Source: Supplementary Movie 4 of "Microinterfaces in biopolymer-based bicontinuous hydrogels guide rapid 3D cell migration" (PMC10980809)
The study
The authors make hydrogels by mixing enzymatically crosslinked gelatin with a physical guest-host (GH) network of modified hyaluronic acid, and test how gel structure affects the movement of embedded cells. Gelatin is kept at 5 wt% while GH content is varied (0, 1 or 3%); adding GH gives gelatin-rich and gelatin-poor domains.

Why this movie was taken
It is part of the spheroid outgrowth assay. Spheroids of juvenile bovine meniscal fibrochondrocytes (about 1000 cells each) are embedded in the gels and imaged live by confocal microscopy. Three panels show one spheroid each, apparently 0, 1 and 3% GH from left to right (panels are unlabelled; the order is inferred). Green: fluorescent gelatin (gelatin-rich domains); unlabelled dark areas: gelatin-poor domains. Magenta: cells (the legend says actin; the live-imaging methods describe a plasma membrane dye). White signal is not explained. Single Z-section, one frame per hour, 8 to 75 h by the printed clock. Scale bar 100 µm.

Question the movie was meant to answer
What do the cells of the spheroid do over time in each gel, and where are they relative to the gelatin-rich and gelatin-poor domains?

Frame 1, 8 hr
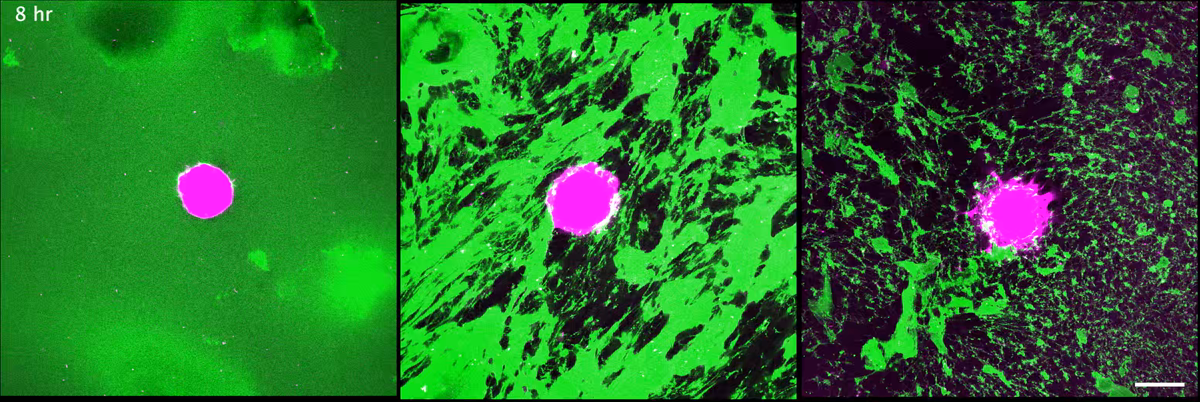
Each gel holds a spheroid of about a thousand meniscal fibrochondrocytes, the cells that build and maintain the knee meniscus's fibrous cartilage. To leave the cluster, a cell must loosen its neighbour contacts, extend actin-driven protrusions, grip the matrix and pull. Gelatin, as denatured collagen, offers integrin-binding and protease-cleavable sites, but its covalent crosslinks hold a mesh that cells generally must cut or squeeze through. The guest-host hyaluronic acid network is held by reversible bonds, so gelatin-poor domains probably yield more easily while offering fewer integrin sites. The experiment asks whether this patterning lets cells out, and by which domains they travel.

At 8 h the three spheroids are still compact, with no clearly detached cells. In the presumed 0% gel, nearly continuous gelatin encloses a smooth, round spheroid. At 1%, elongated gelatin-poor pockets break up the gelatin, and the spheroid's margin is slightly scalloped. At 3%, gelatin is reduced to strands and islands, and cells at the spheroid's edge already extend short, blunt protrusions all around, an early sign of invasion, although uneven packing at embedding could contribute. The bright rims may be cell and gelatin signals overlapping, perhaps where gelatin is compacted or taken up by edge cells; this frame cannot tell.

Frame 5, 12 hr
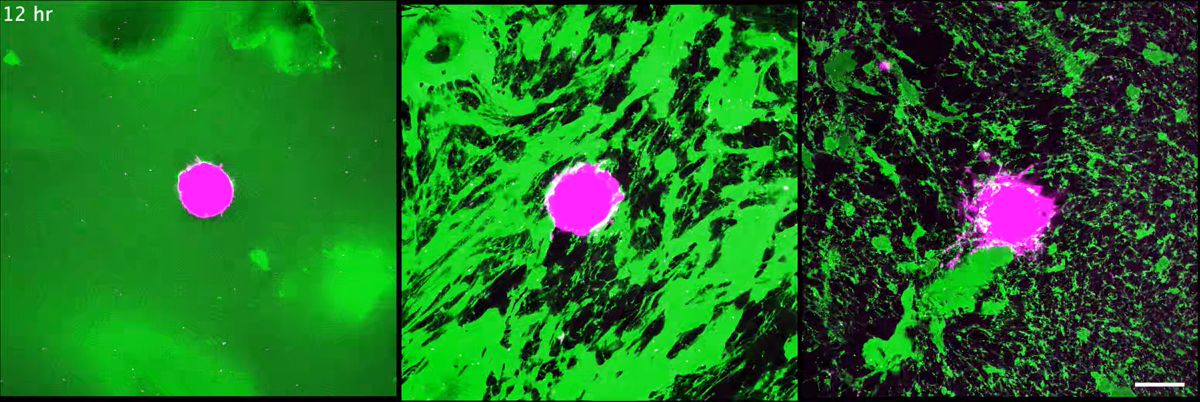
Edge cells in the presumed 3% gel are now committing to invasion. The short, blunt protrusions seen earlier are joined by slender, branching processes reaching up to roughly 100 µm from the spheroid. They run mainly through gelatin-poor space, alongside a large gelatin-rich domain rather than visibly into it. Probably the cells use the yielding guest-host network as a path and nearby gelatin strands as adhesive footholds; whether these are single-cell extensions or short chains of cells cannot be resolved.

The processes appear rather abruptly between 9 and 10 h, just as that gelatin domain fills in, so a shift in gel or focal plane probably exposed part of both; I would not read the change as gelatin deposition or as migration speed. From 10 to 12 h the processes become denser and more continuous, while their tips advance little.

In 0% gel, edge cells show only tiny spikes at the rim, and at 1% the spheroid stays essentially compact, consistent with stronger confinement by crosslinked gelatin.

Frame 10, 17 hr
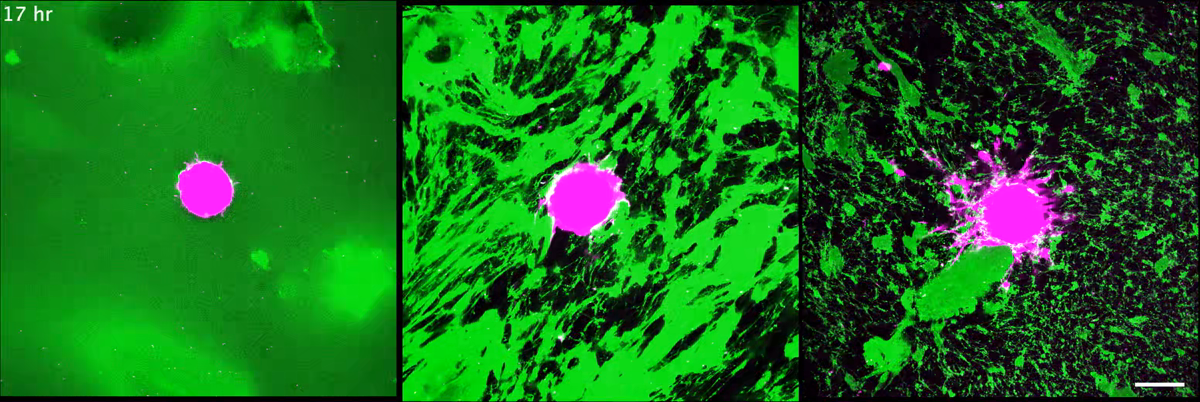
Edge cells in the presumed 3% gel have moved from scattered probing to invasion around nearly the whole spheroid. Processes lengthen steadily, most clearly from 14 h, and some thicken into tapered, cell-like shapes, so cell bodies are probably following their leading protrusions out. Beside the large gelatin domain, one strand advances about 30 µm along the domain's edge and by 17 h ends in a rounded swelling on a thin stalk, possibly a cell body still tethered to the cluster. An isolated cell-like signal appears farther out late on, but in one Z-section it may have entered from another plane.

The large domain is skirted, not visibly entered, while processes weave between smaller gelatin strands. Gelatin around the processes is about as dense as elsewhere at the same distance from the spheroid, so cells may be avoiding the solid interiors but do not yet show a preference for gelatin-poor space. The spheroid core is not visibly depleted.

At 1%, edge cells now extend a few short processes, up to about 40 µm, one of them along a gelatin wall; at 0%, spikes persist without lengthening, so protrusions form there but do not progress.

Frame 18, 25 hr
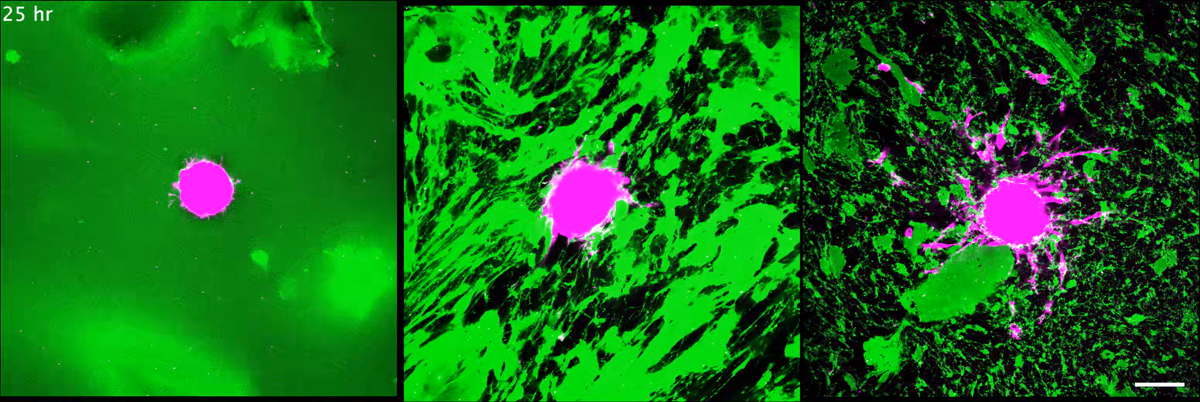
Edge cells in the presumed 3% gel have moved from sending out processes to dispersing. Around most of the spheroid they stretch into thin, radial, spindle-like shapes. One long process already reaches about 150 µm beyond the rim at 21 h and gains little more, to roughly 160 µm by 25 h, so it seems anchored more than advancing. Cell-like bodies now appear apart from the cluster on several sides. Their growing number makes true escape likelier than drift through the focal plane alone, though some may still be tethered above or below. One isolated body appears to move outward by tens of µm per hour around 20–22 h, but hourly sampling leaves its identity uncertain. Another bright body, more than 300 µm out, stays fixed and is probably a stray rather than a migrant.

Processes run along the flank of the large gelatin domain and thread between small gelatin pieces; they keep out of solid gelatin more than they seek empty space. The core has not visibly shrunk, so probably only a minority has left.

At 1%, edge cells now extend processes 60–80 µm long, one lining the gelatin wall of an open channel, so outgrowth is starting there. At 0%, short spikes of about 20 µm persist without clear advance.

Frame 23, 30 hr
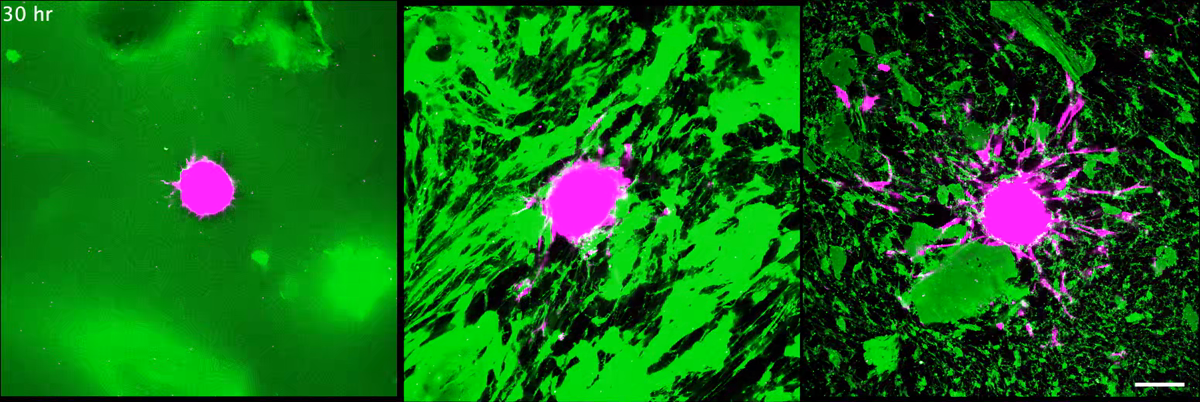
Edge cells in the presumed 1% gel now turn early protrusion into real outgrowth. The process that had been lining a gelatin wall lengthens to about 110 µm by 27 h, and from 26–27 h others extend at the opposite side, both following the long axis of the gelatin-poor channels. By 29–30 h cell-like bodies lie beyond the first side, the clearest about 75–150 µm out. This suggests that the channels guide cells along their gelatin walls, with exit delayed rather than blocked, though any link to the cluster could lie out of plane.

At 3%, dispersal continues. A stout strand appears near the distant elongated gelatin domain between 26 and 27 h, thickens into a body at 29 h and is forked by 30 h; its tip gains little after 27 h. Probably several cells share this route, but the gelatin pattern shifts at 25–27 h too, so some could have entered the section from above or below. Detached cells branch and change shape hourly, as migrating cells probing for grip do. Processes still follow the large domain's margin rather than enter it.

At 0%, one edge cell makes a sustained advance: its process roughly doubles to about 40 µm by 29–30 h and stays, with a second forming beside it, but no cell body follows.

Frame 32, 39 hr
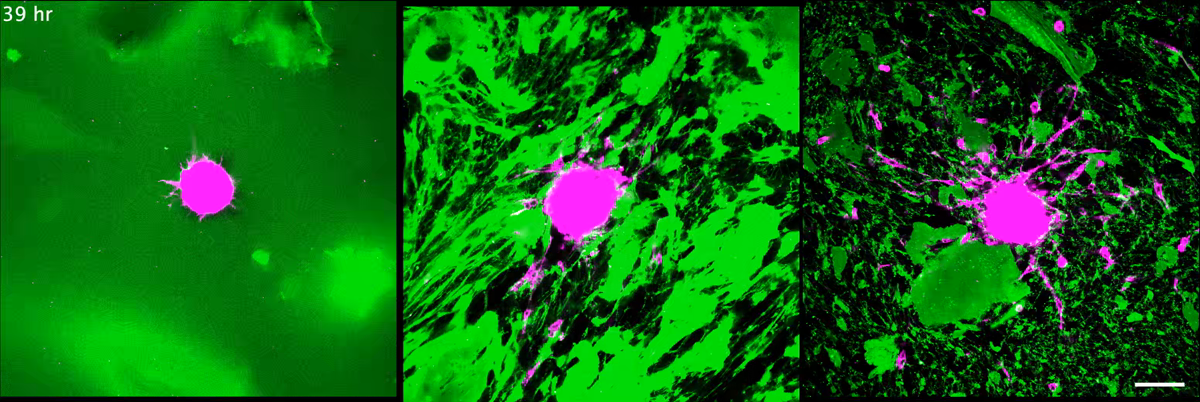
Meniscal cells in the presumed 3% gel now show both sustained outgrowth and wide dispersal. By 39 h, separate bodies lie up to about 350 µm from the spheroid, while new radial processes keep the fringe dense. Several distant cells are compact rather than spindle-shaped, perhaps between protrusion cycles, rounding for division, or cut crosswise by the section. The stout strand toward the elongated gelatin domain thins by 32–33 h, suggesting that its cells moved on or left the plane. Cells line the flank of the large domain through about 34 h, then become sparser there. The domain's section grows by about a quarter over these hours instead of eroding, probably because the section drifts into a broader part of it, so there is no sign that cells digest through it.

At 1%, cells advance as a strand along a gelatin-poor channel until about 34 h, then appear as separate bodies strung farther along it, up to about 300 µm out by 39 h. On the opposite side, cell-like bodies appear in line with the channels from 34 h and lie about 200 µm out by 36 h. Outgrowth is therefore already two-sided, strengthening the case for guided exit.

At 0%, a few processes lengthen slightly, to about 45 µm, and persist, but no cell visibly escapes. Edge cells can therefore protrude there, but dense gelatin probably still blocks passage of their bodies.

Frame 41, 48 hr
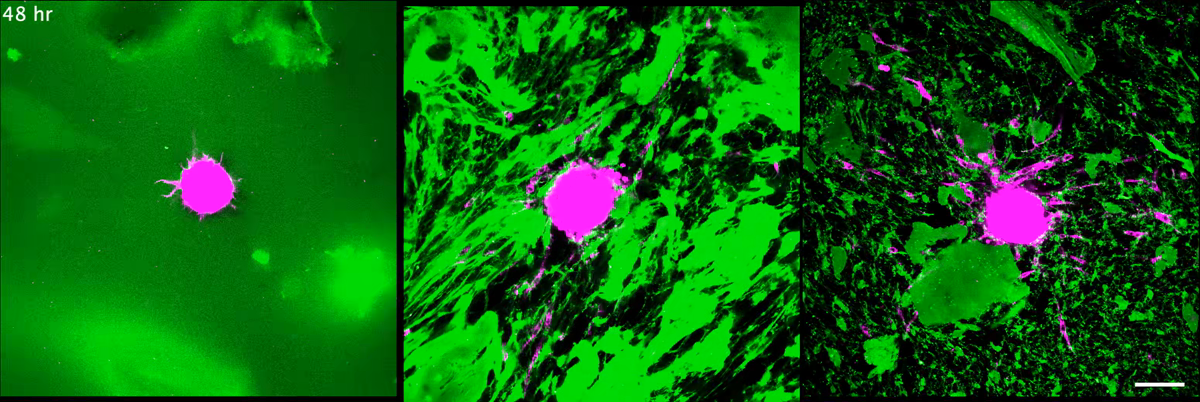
Detached cells in the presumed 3% gel are cycling between compact and spread shapes. Two bodies beyond the spheroid flank that faces away from the large domain's bulk branch into star-like or triangular forms by 42–44 h, then appear slimmer or fragmentary by 48 h. Probably they extend arms to grip gelatin strands, then contract and move on or leave the section. Distant signal is sparser at 48 h, so the section now undercounts migrants. The strand leading away beside the large domain loses its visible link to the spheroid, while its far tip ends about 40 µm farther out, consistent with cells departing along it. Processes touch the domain's corner without entering.

At 1%, cells on both sides travel on. In the first channel they stretch into thin spindles up to about 300 µm out; opposite, bodies in line with the channels move from about 220–250 µm at 41–42 h to about 300 µm at 44–45 h. By 41–42 h a few also lie about 200 µm out in gelatin-poor pockets off this axis, so channels are favoured rather than exclusive routes. Elongated cells point along the local gelatin more often than straight away from the spheroid, as contact guidance would produce.

At 0%, processes reach about 50 µm but release no cell.

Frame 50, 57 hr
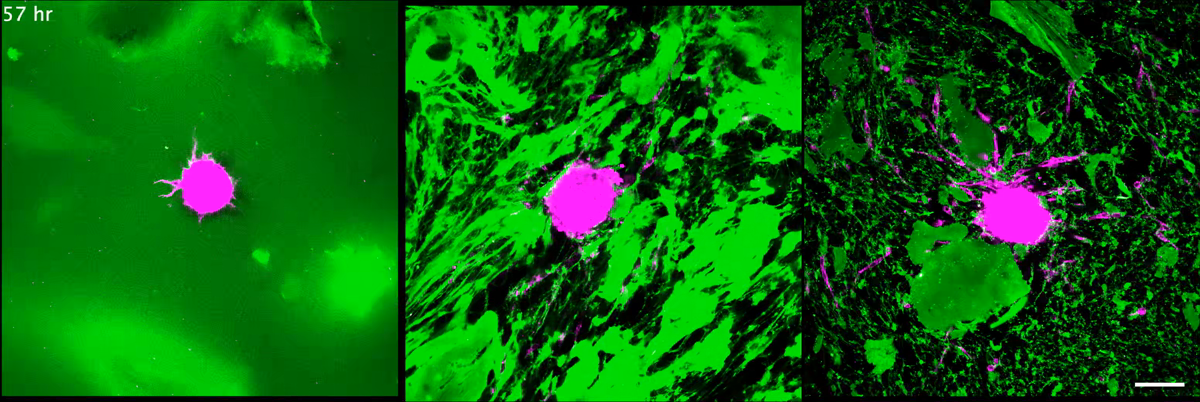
Cells in the presumed 3% gel may now be rearranging the matrix as well as threading through it. Cells line both sides of one elongated gelatin strip at 50–54 h. From 55 h the strip narrows, and by 57 h its middle has thinned almost to a break, with a cell still stretched along its inner side. Beside it a gelatin-free gap opens from 54 h and widens to roughly 60 by 90 µm, and nearer the spheroid a thin gelatin strand becomes a thick wedge by 56 h. Contracting cells probably pull gelatin pieces through reversible guest-host bonds, but local digestion or drift of the strip out of the section would look alike. The large domain beside the spheroid stays put.

One distant cell is round at 52–53 h, then is replaced by 54 h by a spindle ending at the tip of the distant elongated domain, which holds there; if it is the same cell, it rounded and re-anchored. New spindles near the rim show that recruitment continues.

At 1%, cells reach at least 320 µm out at 48–51 h, including some in gelatin-poor pockets off the main channel axis, then fade from the section, which need not mean retreat. At 0%, the longest processes, about 50–60 µm, persist, still without escape.

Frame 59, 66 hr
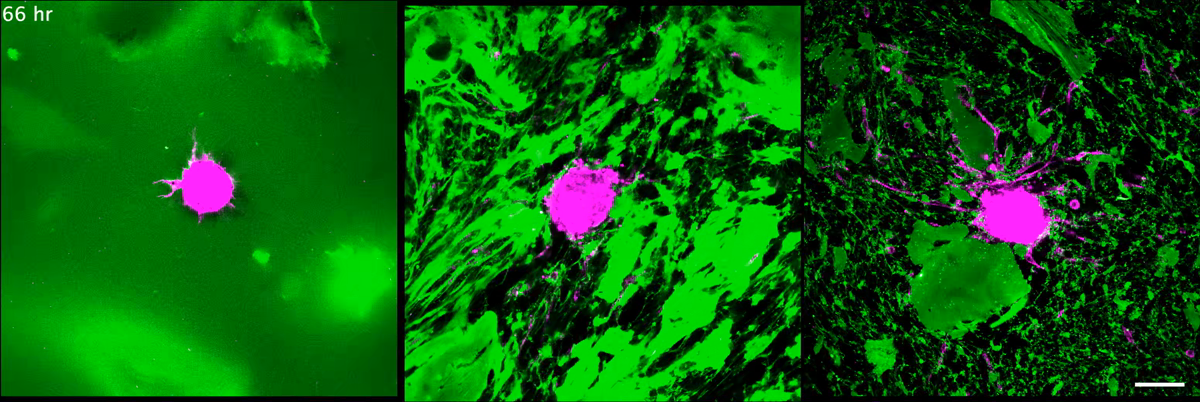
Cells in the presumed 3% gel keep invading by using gelatin domains as tracks and anchors. Near the rim several thick spindles are replaced by long, thin processes, but the gelatin pattern also shifts between 57 and 58 h, so part of that change is a new focal plane. One process reaches the edge of a gelatin island by 57 h, stays close to it for hours, then extends roughly 40 µm along the island's border by 66 h, suggesting slow probing before renewed advance. Another lengthens along the flank of the leaf-shaped domain, which keeps its position and outline. A blurred cell-like spot lies within that domain's base and does not move; a cell may be lodged in the gelatin or lie just above or below it. Recruitment continues: from 62–63 h a new process, about 50–60 µm long, grows beside the large domain's corner without entering it.

Near the rim, a small elongated cell becomes teardrop-shaped at 64 h and a ring by 66 h, its periphery labelled. It may be rounding for division or detaching; no daughters are visible.

At 1%, a channel spindle is conspicuous around 60 h, then channel cells become fragmentary; retraction, dye loss or exit from the section could explain this. At 0%, the longest processes remain near 50–60 µm, without escape.

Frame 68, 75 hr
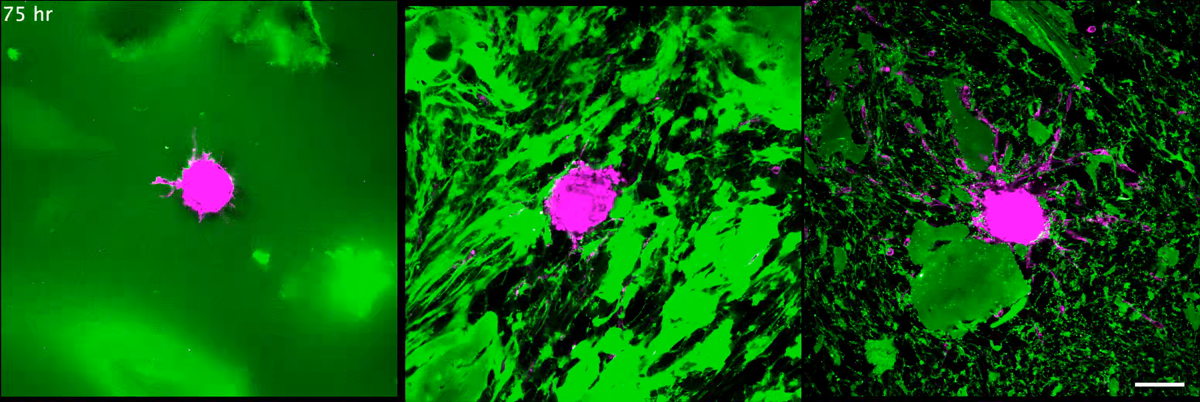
Cells in the presumed 3% gel are reorganising their routes rather than simply spreading outward. Separate pieces of signal join into a nearly continuous process over 100 µm long, most clearly from 72 to 75 h. It runs through gelatin-poor space toward the distant elongated domain, so recruitment continues. Another cell-like body spreads into a star shape about 100 µm from the rim by 74 h, while the process at the gelatin island thins but keeps its hold.

The ring-shaped cell from 66 h extends a tail by 68 h and is teardrop-shaped again by 70 h, then fades without visible daughters. This favours transient rounding over division. The process by the large domain's corner shortens after briefly ending in a rounded body at 72 h, so it was probably a failed probe, or its cell left the section. The large domain remains unentered.

At 1%, channel signal becomes sparse, perhaps because cells left the section. At 0%, the longest process reshapes its tip without releasing a cell, so confinement holds through 75 h.

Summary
Fibrochondrocytes leave a spheroid when edge cells protrude, grip the matrix and bring their bodies through it. Covalently linked gelatin probably resists this passage, while gelatin-poor guest-host space yields and nearby gelatin offers adhesion.

In the presumed 3% gel, edge cells already bear blunt protrusions at 8 h, send out slender processes by 12 h, and invade around nearly the whole rim by 17 h. Separate cell-like bodies are common by 25 h and lie up to about 350 µm out by 39 h. New processes still form until 75 h, so recruitment continues.

In the presumed 1% gel, processes reach 60–80 µm by 21–25 h, cell-like bodies leave from 29–30 h, and cells travel mainly along channels on two sides, reaching about 300 µm by 39–45 h. In the presumed 0% gel, a few processes slowly lengthen from about 20 µm at 25 h to 40 µm at 30 h and 50–60 µm by 57 h, and branch, but no cell visibly escapes. Cell signal dims late in the 1% and 3% gels, so dye loss as well as exit from the section could explain the cells that seem to disappear; the study's 3D movie of spheroid outgrowth still shows many dispersed cells at its end.

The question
The movie answers the question largely for outgrowth and partly for location. Cells disperse early and in all directions at 3%, later and mainly along channels at 1%, and only protrude at 0%; the 8, 17 and 39 h frames show this best. The study's labelled 3D movie shows the same ranking, which supports the inferred panel order. Outside the 3% spheroid, cells avoid solid gelatin but do not gather in the emptiest space: from 39 h, about 57% of cell signal in most sampled frames lies where gelatin and gaps mix, against about 40% expected at the same distances, and 1–3% lies in solid gelatin against about 15%. This fits travel along gelatin borders. No cell visibly enters the large domain (17–75 h), although one blurred cell-like spot lies within another domain. At 1% cells also tend to avoid solid gelatin, less decisively. A single section that shifts at 9–10, 25–27 and 57–58 h cannot exclude links or gelatin contact above or below, hourly frames do not securely track individuals, and one spheroid per gel shows no variability. Adhesion to gelatin remains unmeasured.

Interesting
First, protrusion and escape separate at 0%: by 57–75 h processes are long and branched, yet cell bodies stay. Nuclear size or insufficient proteolysis may limit exit. Tumour cells facing dense collagen likewise sent in protrusions without nuclei when matrix metalloproteinases were inhibited, yet still moved along clefts (PMC10753497). I am confident of the pattern, not the cause. Labelling nuclei and inhibiting or boosting matrix metalloproteinases would test it.

Second, outgrowth at 1% follows the channels. Between 25 and 58 h about two thirds of elongated cell shapes lie within 30° of the local gelatin direction (one third expected by chance), while at 3%, where gelatin has little common direction, two thirds point radially. This suggests contact guidance, but channels may simply be the only openings, and some cells leave off-axis. Comparing 3D tracks with channel direction, and blocking integrins, would separate guidance from easy passage.

Third, the 1% spheroid widens in section from about 125 to 145 µm by 30 h, then becomes mottled and dimmer inside by 75 h, while the 0% and 3% cores stay bright. Cell loss, death or loosened packing could cause the mottling; so could dye loss or a changed section plane. I have low confidence in any biological cause. Viability dyes, a genetically encoded membrane marker and volumetric imaging of nuclei would tell.

